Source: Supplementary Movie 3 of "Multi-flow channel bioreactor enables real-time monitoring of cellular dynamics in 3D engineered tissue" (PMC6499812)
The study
The authors built a bioreactor that fits under an upright confocal microscope and used it to film fluorescent cells in 3D scaffolds under different flow conditions. Here, porous PLLA/PLGA scaffolds were seeded in fibrin with human adipose microvascular endothelial cells and human dermal fibroblasts, kept static for 5 days, then moved to the bioreactor.

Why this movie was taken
To follow individual tip cells, the leading ends of vessel sprouts. Endothelial cells (ZsGreen-expressing) are shown in red. Coloured dots are manual tracking marks on tip cells, picked at random and tracked blind, 10 per scaffold; colours repeat. Each panel is one scaffold: four at left under direct flow (0.1 mL/min through the scaffold), three at right under bypassed flow (control; medium goes through a nearby channel). The empty panel holds the clock, day 7 after seeding plus hours (the description says day 8). Frames are z-projections, scanned hourly. Scale bar 250 µm.

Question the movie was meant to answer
How do endothelial tip cells move, in speed and direction, under direct flow and under bypassed flow?

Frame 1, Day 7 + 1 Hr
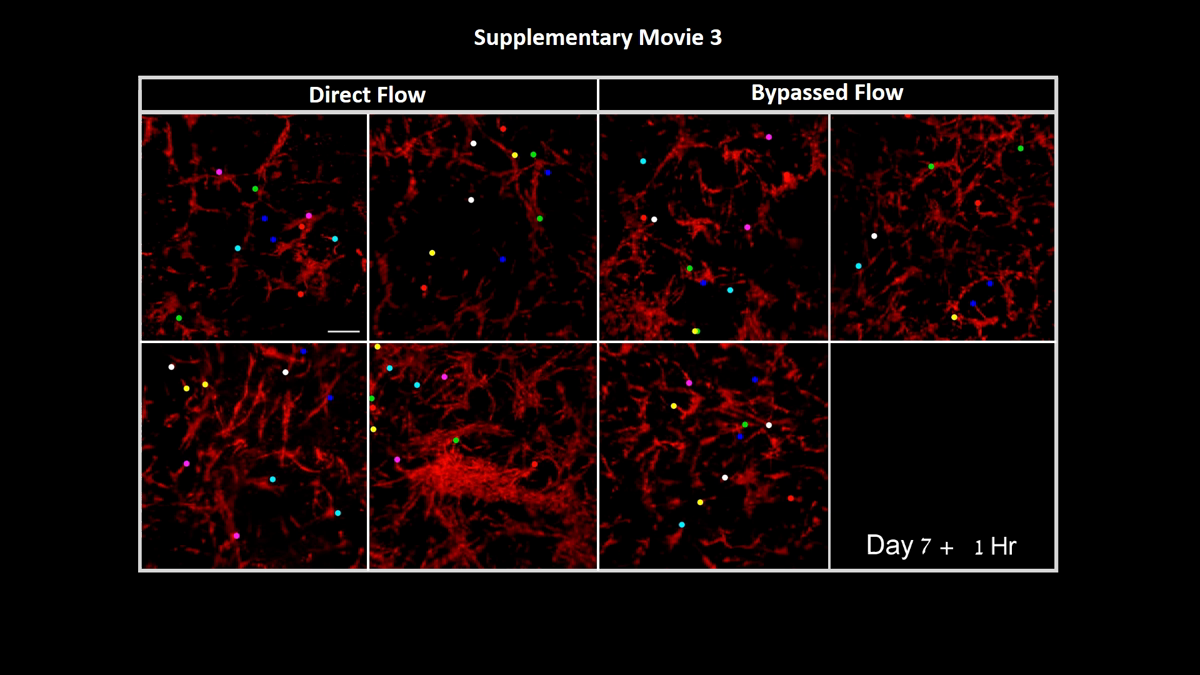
In these scaffolds, endothelial cells are assembling into a primitive vessel network. ZsGreen reports only the endothelial cells; the dermal fibroblasts, fibrin and polymer walls are present but unseen. In similar co-cultures, fibroblasts supply VEGF and matrix and help stabilise young vessels. A tip cell at the end of each sprout senses these cues with filopodia, cuts through fibrin with proteases and pulls forward, while stalk cells follow and extend the tube. Direct flow forces medium through the construct, adding shear and interstitial flow and possibly skewing growth-factor gradients. Bypassed flow largely spares the cells these forces, so the comparison asks whether flow changes tip speed or direction.

At day 7 + 1 h the network is already established but immature: endothelial cells form elongated, branching cords, alongside short isolated fragments and gaps a few hundred micrometres wide, probably pores or struts not yet colonised. Projections cannot show whether the cords have lumens. Starting states differ even within a treatment, from sparse cords to a dense endothelial mat in one direct-flow scaffold, so later differences need not come from flow. Many tracked tips sit at cord ends or gap edges; a few lie where little endothelial signal is visible, perhaps on dim, thin sprouts. One frame gives no motion yet.

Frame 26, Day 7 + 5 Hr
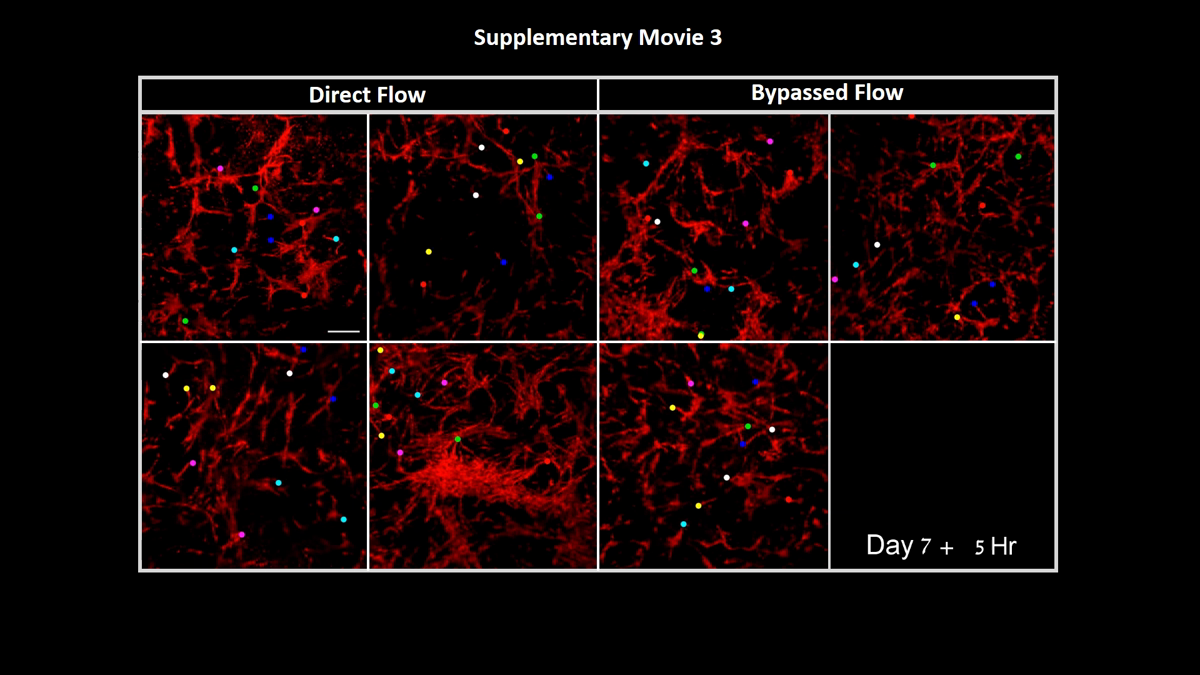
Tip cells are crawling while the network behind them holds its shape. Over these four hours most tracked tips end within a few tens of micrometres of where they began and some barely move. The furthest two both lie around the dense endothelial mat: one travels about 140 µm toward it from its far surroundings, and one about 100 µm outward along a cord that leaves it. The typical tip makes roughly 7–9 µm/h net, plausible for a cell that must repeatedly protrude, grip and degrade fibrin before pulling forward.

Headings differ within most scaffolds, suggesting local guidance. Some of the early motion is passive, because whole networks in both regimes shift by about 10–35 µm in the first hour and the bypassed ones then largely shift back. With that removed, net movement is still somewhat larger under direct flow, though overlap between scaffolds makes this only a hint. No large gap has been bridged.

The sudden brightening of the upper-left direct-flow network between 4 and 5 h, with new speckle, is probably an imaging change: existing cords became easier to see, so it is not evidence of rapid sprouting or increased ZsGreen expression.

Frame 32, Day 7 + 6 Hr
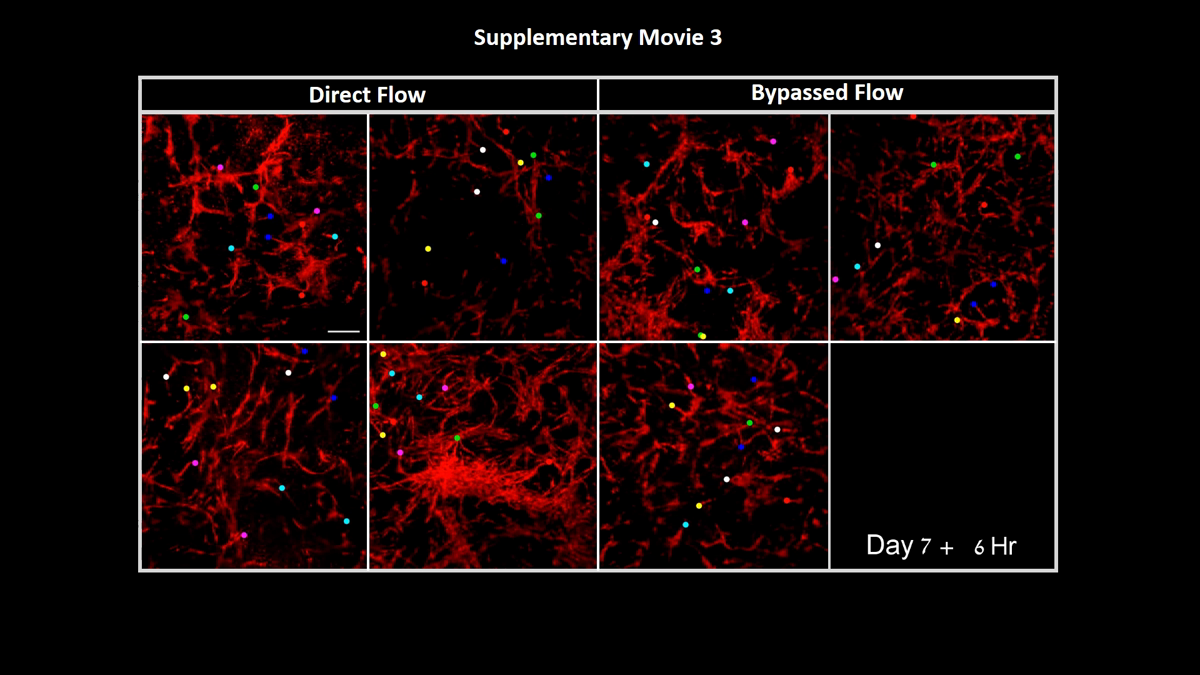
Tip cells keep advancing in small, uneven steps while the cords behind them hold their branching pattern. In this hour most tracked tips shift by less than about 25 µm, typically around 15 µm, not far above the error of manual marking. Such near-pauses fit a cell that probes and digests fibrin before its next pull, though hourly scans cannot show that cycle.

The largest steps, about 50 µm, belong to a tip near the large gap in the lower-left direct-flow scaffold and to one beside the dense mat, but a bypassed-flow tip covers about 40 µm and the typical step is the same under both regimes, so this hour shows no flow effect on speed. In the lower-left scaffold, several lower tips share a heading while most upper tips barely move. Rigid drift of the whole construct therefore explains this step poorly; local gel deformation or shared local guidance remains possible.

No gap closes, and the upper-left network keeps its new brightness and speckle without obvious new branches, consistent with an imaging change.

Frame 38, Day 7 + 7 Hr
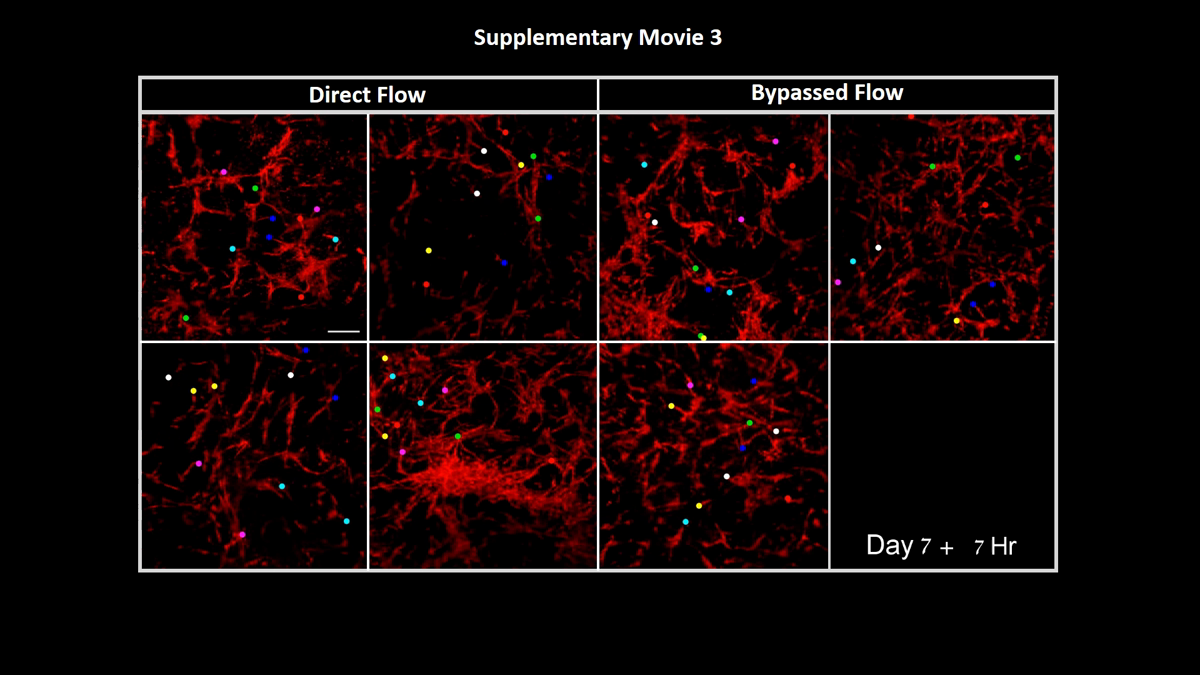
Tip cells are still making uneven, individual steps: most move less than about 25 µm in the hour, while a few go 40–60 µm. One tip in the lower-left direct-flow scaffold shifts about 60 µm toward a neighbouring tip without contact, but its whole network slides about 20 µm the same way and dims in this hour, so the cell's own advance is nearer 40 µm.

A bypassed-flow tip covers about 55 µm, so forced flow is not needed for fast steps. It and a neighbouring tip in the right-hand bypassed scaffold head in nearly opposite directions, which drift cannot produce; they are probably following different local cues, such as matrix or fibroblast signals. Beside the dense direct-flow mat, several tips share a heading while one at its edge barely moves, so local gel deformation and common guidance both remain possible.

Cords keep their branching pattern and no large gap closes. The upper-left speckle fades without loss of main branches, supporting an imaging cause.

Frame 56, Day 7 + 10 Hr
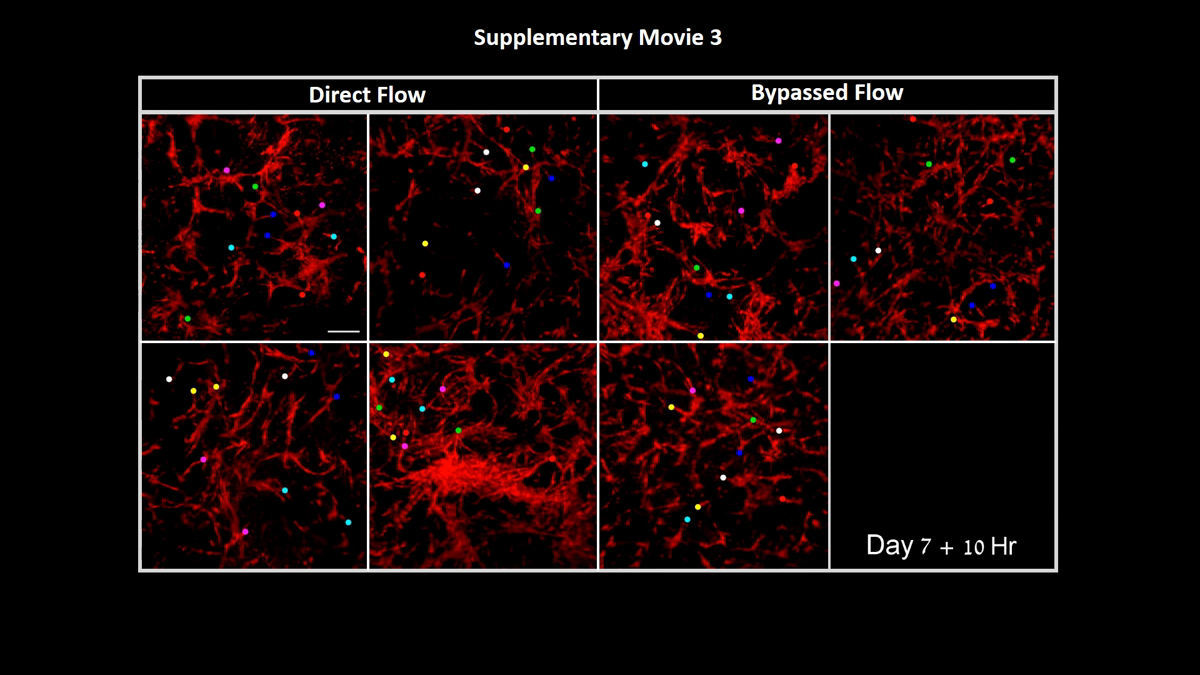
Tip cells keep inching through the fibrin while the network behind them stays in place. Over three hours the typical tip ends about 20–50 µm from its start, still roughly 10 µm/h net, with pauses and turns in between.

The longest move, about 90 µm, belongs to a tip beside the dense direct-flow mat. It and two neighbours have drawn closer together from different directions, which rigid drift cannot produce. Attraction to a shared cue or existing cord is plausible, and tip convergence can precede vessel fusion, but no join is visible.

Around the large gap in the upper-right direct-flow scaffold, several tips advance 55–75 µm with a similar heading while another moves the opposite way, so flow alone is unlikely to set direction. These two direct-flow scaffolds move most; the other two resemble the bypassed ones, where one tip still travels about 70 µm. Any flow effect on speed remains small beside scaffold-to-scaffold variation.

Signal returns to the dimmed lower-left cords in their earlier pattern, so that dimming was probably optical rather than sprout loss.

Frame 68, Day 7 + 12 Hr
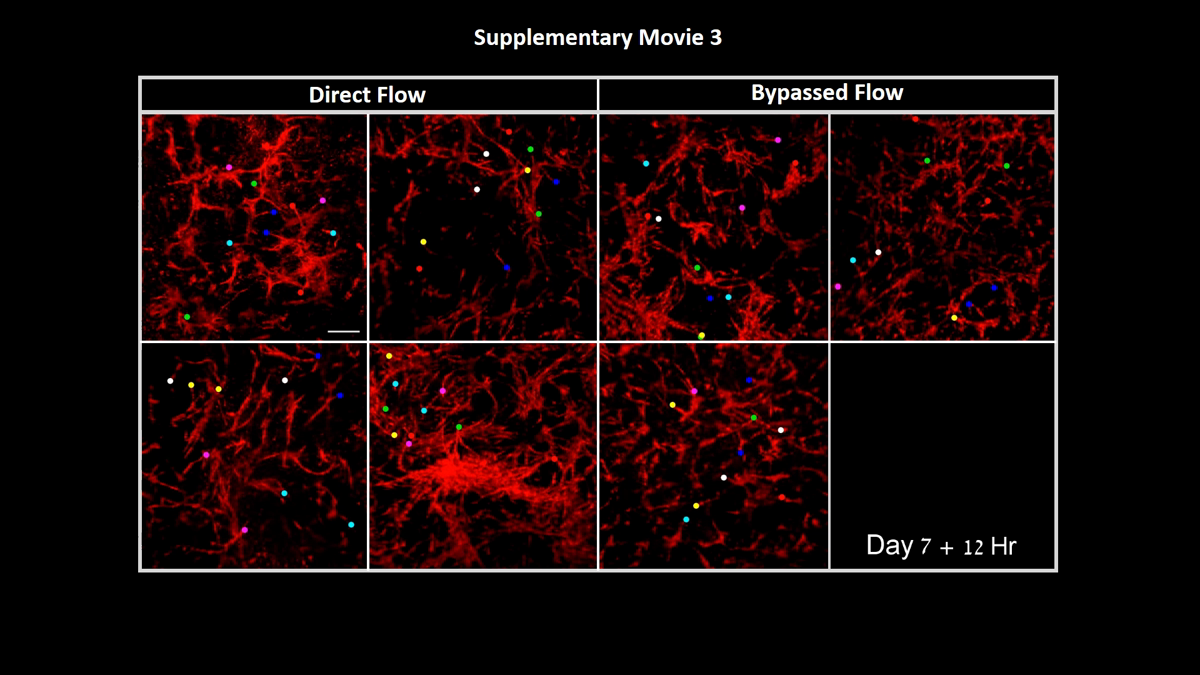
Tip cells under direct flow are somewhat more mobile than bypassed tips in this interval. The typical direct-flow tip ends about 26 µm from its start over two hours, against about 15 µm under bypassed flow, where one scaffold's tips barely exceed marking error. All four direct-flow scaffolds have a tip whose mark moves about 50 µm or more. Flow could be stimulating motility through shear or altered cue delivery, but a bypassed tip still covers about 65 µm.

Some of the direct-flow excess is passive. In the upper-left scaffold nearly all tips share a shift of about 25 µm, and its cords slide by the same amount in the same direction, so most tips there hardly crawl at all. One tip travels about 70 µm, of which roughly 45 µm is its own. The rest of the excess comes from the other three scaffolds, where the networks stay put; in the upper-right and lower-left ones headings diverge, which fits local guidance.

The upper-left speckle and brightness return over the same branches, again probably optical. No clear new junction or gap closure appears.

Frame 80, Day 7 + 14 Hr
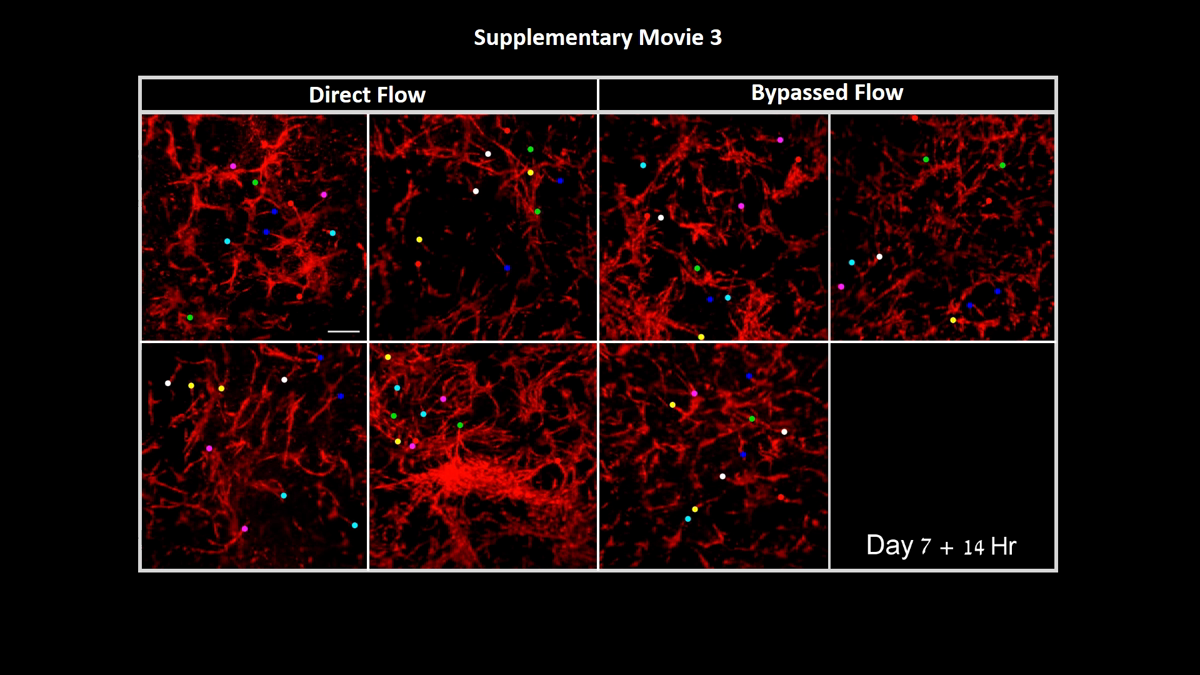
Tip cells slow, or settle into smaller steps, in most scaffolds, while those beside the dense direct-flow mat appear more mobile. There the typical tip ends about 35 µm from its start, one reaching roughly 85 µm over two successive hours; elsewhere, under either regime, most end 10–25 µm away. The direct-flow excess has narrowed and depends largely on that scaffold, and part of it is passive, because the endothelial network there shifts about 25 µm in the direction most tips take. Outside it, a lower-left direct-flow tip covers about 60 µm, against about 40 µm for the fastest bypassed tip.

The tip rooted at the mat's edge moves only about 15 µm, but it does so outward, against that shift. A short, straight stem now shows behind it, joining it to the mat, so it is leading a sprout rather than riding in the gel.

In the lower bypassed scaffold, two neighbouring tips close from about 130 to 95 µm apart, so tips approach each other without direct flow too. No contact or new junction is visible, and the large gaps stay open.

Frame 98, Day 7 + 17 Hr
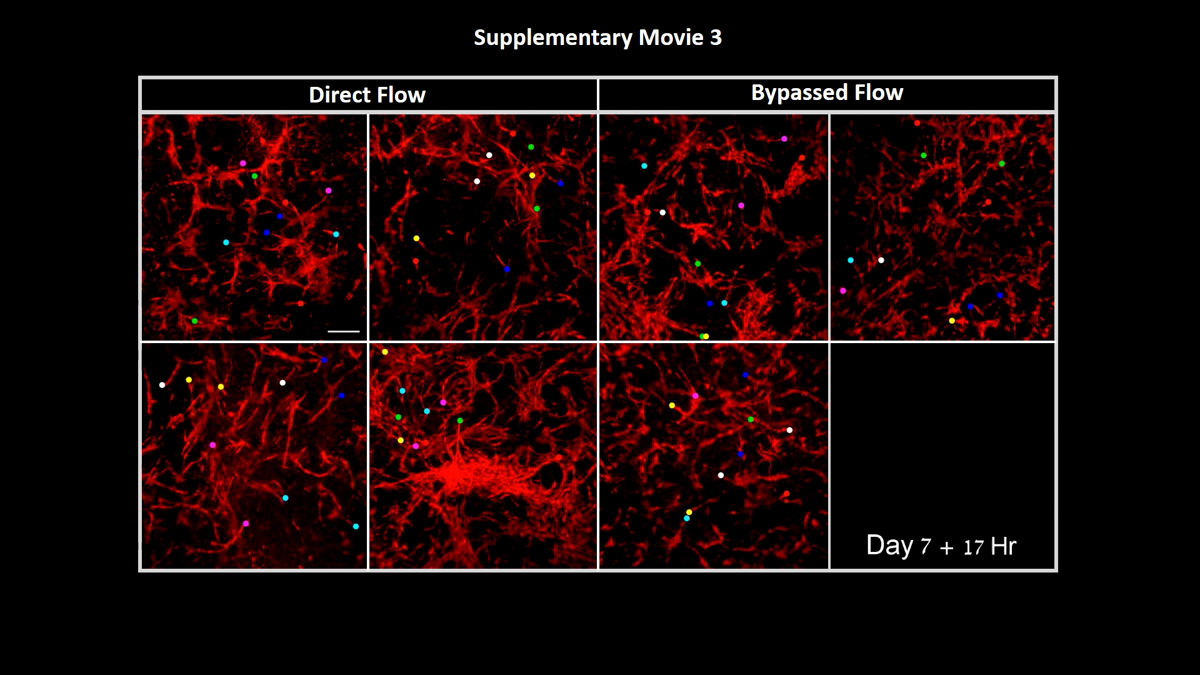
Tip cells continue their slow, stepwise crawl, and the most mobile group is now in a different scaffold. Tips in the upper-left direct-flow network typically end about 45 µm from where they were three hours ago, the furthest about 80 µm. Elsewhere, including beside the dense mat, most end 20–35 µm away, and the typical tip covers the same distance under either regime. The direct-flow excess thus comes and goes within individual scaffolds, which points to local conditions at least as much as to flow. Headings in that network diverge and its cords stay in place, so drift cannot explain its movement.

In the upper-right direct-flow scaffold, one tip advances about 75 µm over successive hours toward the cord bordering the gap. Such persistence suggests a sustained cue, perhaps from that cord or nearby fibroblasts. The tip at the edge of the dense mat moves another 35 µm outward, and a thin cord links it back to the mat, as expected when stalk cells follow.

The converging pair in the lower bypassed scaffold closes further, to about 50 µm, mainly because one tip advances while the other nearly stays put. This could precede anastomosis, but the marks obscure any contact. Main cords persist and the large gaps remain open.

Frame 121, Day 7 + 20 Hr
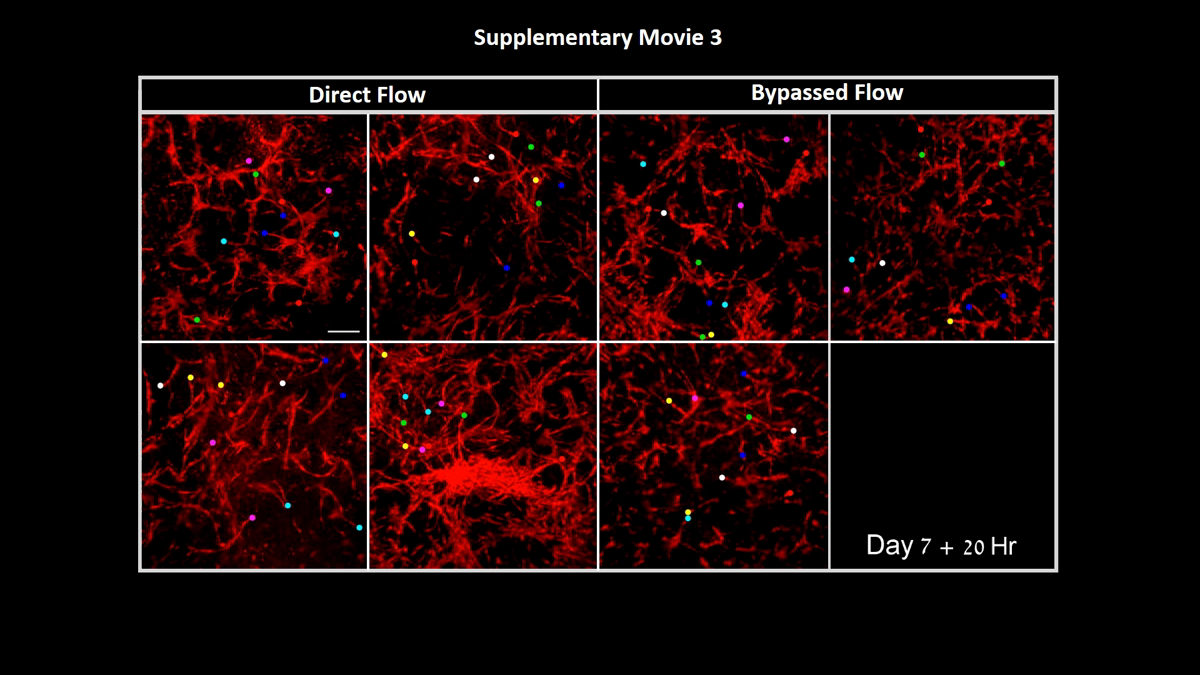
Most tip cells have settled back into short steps, and the most mobile group is again beside the dense direct-flow mat. Typical tips there end about 45 µm away over three hours, against roughly 15–20 µm elsewhere under either regime.

Four tips on one side of the mat drift gradually toward it on nearly parallel paths, while the tip at its edge continues outward by about 50 µm, drawing a longer, thinner cord behind it. Rigid drift cannot give both motions. The four could be crawling along a shared cue or riding in gel pulled by contractile cells, whereas the edge tip is extending its own sprout.

Two lower-left direct-flow tips each cover about 65 µm and also lead visible cords; both push into the large gap, which narrows locally without closing. One bypassed tip covers about 55 µm, so long steps still occur without direct flow.

The converging pair in the lower bypassed scaffold stalls about 50 µm apart, so proximity has not led to visible fusion. Another bypassed pair separates, from near overlap to roughly 70 µm. Main cords persist and the large gaps remain open.

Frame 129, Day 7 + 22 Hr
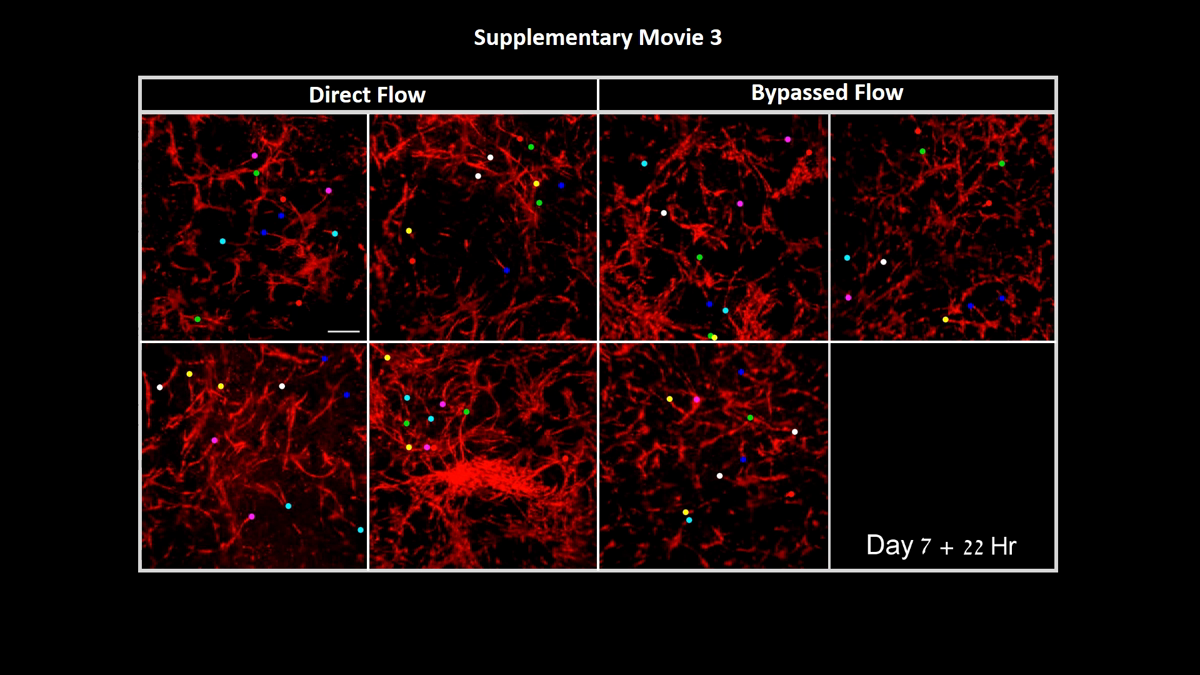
Tip cells have largely slowed, and the two flow conditions look alike over these two hours. The typical tip ends only about 15–25 µm from its start under either regime, and the longest moves, about 60 µm, occur in both. Long steps are isolated: in the upper-left direct-flow network one tip advances about 60 µm while nearly all the others stay within marking error. Such pauses probably reflect each cell's local matrix and adhesions rather than a scaffold-wide signal.

The sprout growing from the edge of the dense direct-flow mat adds another 30 µm and its tip now lies against a neighbouring cluster of endothelial cells. The cord behind it runs from the mat almost to that cluster, so it may be about to join the two, although the mark covers the point of contact.

Nearly all tips beside the mat share a small sideways shift and the network moves with them by about 20 µm, so part of their motion is gel drift. One tip's move of about 60 µm toward the mat exceeds it.

The formerly converging pair in the lower bypassed scaffold separates slightly, to about 65 µm. In the upper-left bypassed scaffold, two tips close from about 70 to 35 µm, without a resolvable junction. Main cords and large gaps persist.

